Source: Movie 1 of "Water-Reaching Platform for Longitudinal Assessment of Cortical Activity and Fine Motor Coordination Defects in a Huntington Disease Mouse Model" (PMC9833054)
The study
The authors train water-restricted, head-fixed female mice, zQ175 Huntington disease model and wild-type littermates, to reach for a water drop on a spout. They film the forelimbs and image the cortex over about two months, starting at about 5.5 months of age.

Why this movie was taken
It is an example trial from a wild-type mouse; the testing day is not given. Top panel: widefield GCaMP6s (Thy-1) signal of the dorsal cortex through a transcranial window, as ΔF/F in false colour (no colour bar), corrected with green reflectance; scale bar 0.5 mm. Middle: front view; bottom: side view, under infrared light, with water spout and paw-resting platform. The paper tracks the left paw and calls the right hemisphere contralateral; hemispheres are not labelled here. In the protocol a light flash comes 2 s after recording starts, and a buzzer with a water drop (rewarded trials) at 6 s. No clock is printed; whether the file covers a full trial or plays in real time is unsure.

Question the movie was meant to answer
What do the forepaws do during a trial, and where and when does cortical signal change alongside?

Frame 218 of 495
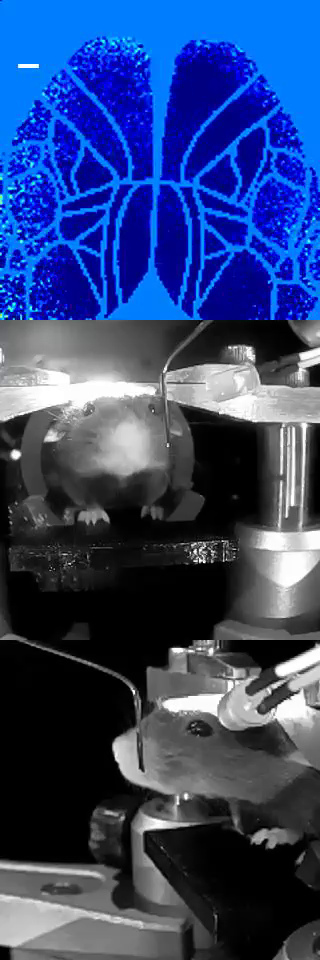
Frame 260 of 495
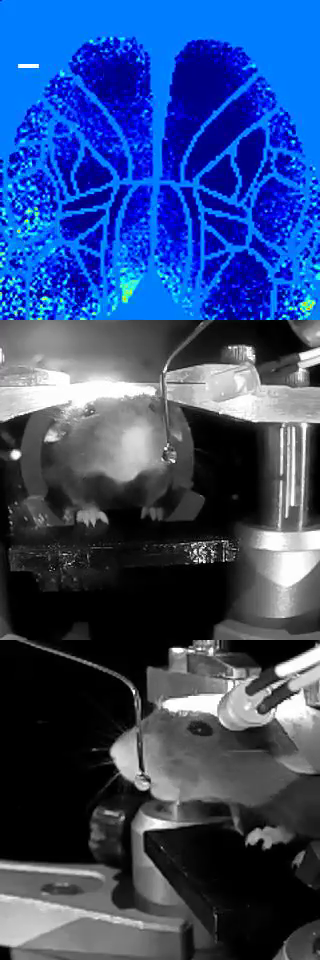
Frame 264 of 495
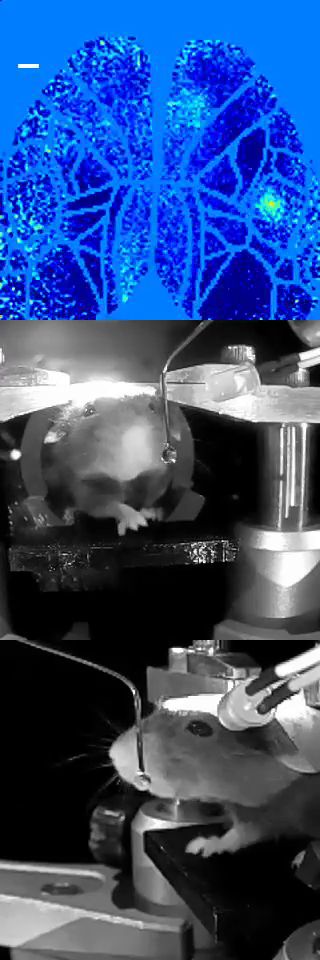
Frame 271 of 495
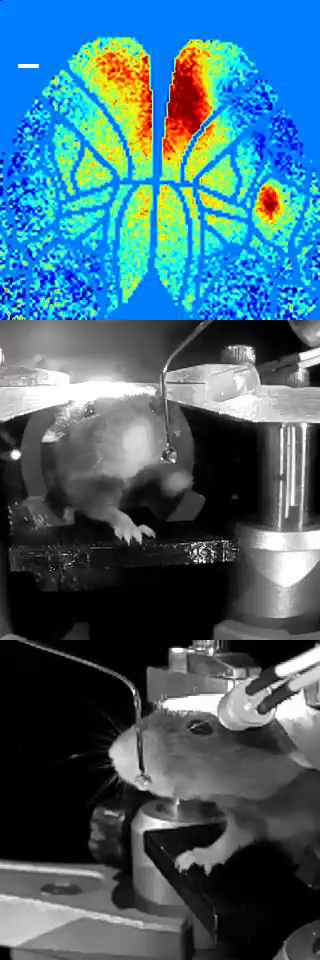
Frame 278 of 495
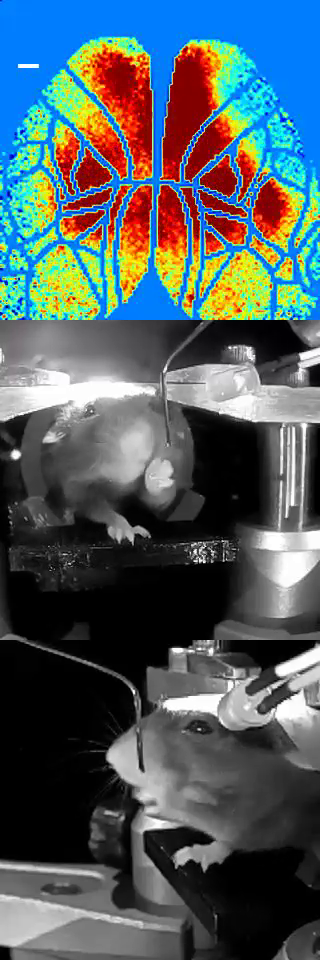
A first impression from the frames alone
A confined one-sided whisker-area focus and a medial frontal focus ignite before the reaching paw lifts. Seen: the whiskers fan at 258-259. A compact lateral focus appears in one hemisphere at about 262, and its medial frontal partner reaches the same level about two frames later. Both are intense by 269-271, when the reaching paw first lifts. The opposite lateral area shows no matching focus. Established: barrel cortex projects to whisker and secondary motor areas. Inference: whisker contact with the spout or drop may locate the target or act as the go signal for a forelimb reach, making this a whisker-guided reach. The support-paw step at 261 overlaps, so its commands and feedback are a competing cause of the frontal part.

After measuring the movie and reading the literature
Whisker-area focus lights up before reaching paw lifts
In one trial of one mouse, a small patch in the whisker area opposite the water spout and a patch in the frontal cortex brightened about 0.1 s before the reaching paw lifted, but after the whiskers had swung forward and the other paw had already stepped.

No test available here can decide the proposed mechanism: contact is not resolved, and there is no trimmed, no-contact or spout-swapped movie. What follows rests on one trial of one mouse.

The event itself is real. The drop appears at frame 241. About 16 frames later the face moves, and by 258-260 the whiskers have swung forward around the spout. At 261 the right, supporting paw steps. From 262 a compact patch in the right barrel field brightens while its left mirror barely changes; the right-minus-left difference clears its pre-drop maximum (1.0) at 263 and reaches about 4. A medial frontal patch brightens with it. The left, reaching paw leaves the platform at 270-271, roughly 0.1 s after the foci start if the movie runs at 60 frames per second, which is inferred.

Two parts of the first reading need trimming. The frontal patch is not shown to follow the lateral one: it starts deeper in the clipped colour floor, and both leave it together. And the foci precede the reaching paw's lift, not the first forelimb act.

The favoured cause is touch of the spout or drop by the left whiskers or face. The patch is opposite the spout side, and a weaker one-sided rise at nearly the same place followed an earlier whisker protraction, with no drop and little paw motion (one episode). Right forelimb sensory cortex stays near floor while the barrel patch is bright.

Several published measurements pull the other way. Peak barrel-field signal is similar in both hemispheres across mice, though those peaks span seconds. In HD mice it is larger on unrewarded reaches, with no drop, so drop contact is not required. On day 45 the early lateral spot is weak in the example panel. The HD movie shows a broader, weaker right response with bilateral midline activity: a partial repeat at most.

The paper already plots the pattern: the wild-type day-8 panel at about 0.5 s in Fig 5A shows the same two patches, uncommented, and its Discussion offers whisking for barrel-field differences. Whisker-to-secondary-motor activation before a rewarded action is established for licking, and in rats trimming the large whiskers spared reach-to-grasp. What remains new is the single-trial order of whisking, step, foci and lift, and a caution: early lateral or frontal signals in this task need not be forelimb signals.

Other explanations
1. Whisking movement or reafference without contact, about 20%. For: follows the whisker fan; no drop needed. Against: symmetric whisking should give more symmetric foci, and the left mirror rises little. Whisking symmetry could not be measured.

2. Forelimb, postural or reach-preparation signal: about 12% for the barrel focus, about 60% for much of the frontal part. For: the support step at 261 overlaps; activity rises broadly in both hemispheres. Against for the barrel part: right forelimb S1 ROI stays at -1.9 to -1.5 until 266 while the focus is bright; the stepping paw's own cortex is the left hemisphere.

3. Smell, vapour or the tone alone: may trigger the sequence but does not predict a compact barrel-field spot; under 5% for the spot.

4. Artefact (motion, haemodynamics, display): under 5% for the foci (compact, mirror absent, on the map, also in Fig 5A). Display clipping does undermine the barrel-to-frontal order.

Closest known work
- PMC9833054 (source, opened): nearest; plots the same pattern in Fig 5A. Left as new: only the single-trial order of whisker protraction, support step, foci and lift.
- PMC8285666 (opened in passages): nearest other paper; widefield imaging shows focal wS1/wS2 activation after whisker deflection, then frontal areas including wM2, before licking. Differs: imposed deflection, licking, many sessions, causal tests.
- PMC5826357 (opened in passages): in rats, macrovibrissa trimming impairs orienting but not reach-grasp; infraorbital nerve cut transiently abolishes reaching. Differs: freely moving, no imaging. Argues against a necessary macrovibrissa role in the reach itself.
- PMC10731520 (opened in passages): same university department and method, whisking-related widefield signals when whiskers of two mice can touch; no reaching.
- PMC4764557 (abstract only): whisker touch guides locomotion in head-fixed mice.
- Galinanes 2018: known only through the source's citation; not found in searches.

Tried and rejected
- Barrel leads frontal by two frames: rejected as an onset order; frontal pixels start deeper in the clipped floor and both leave it together at 260-262.
- Drop contact as a requirement: rejected; sspbfd is larger in HD unrewarded reaches.
- Front-view whisker counts: insensitive. Side-view count sees the fan at 94-96, 104 and from 259, but misses frames between.
- Left paw motion ROI at 263-268: contaminated by the right paw, so toe brightness and inspection were used.
- Drop contrast dip at 257-258 as proof of contact: rejected, the whole snout blurs.
- Movie 2 right-sided excess at 238-242, before or at drop appearance: within earlier fluctuation (maximum 0.77), not counted.
- Late trial (400-430, 440-495): right minus left is negative on average (-1.22, -0.69), and whisker counts there are too low to use as a control.

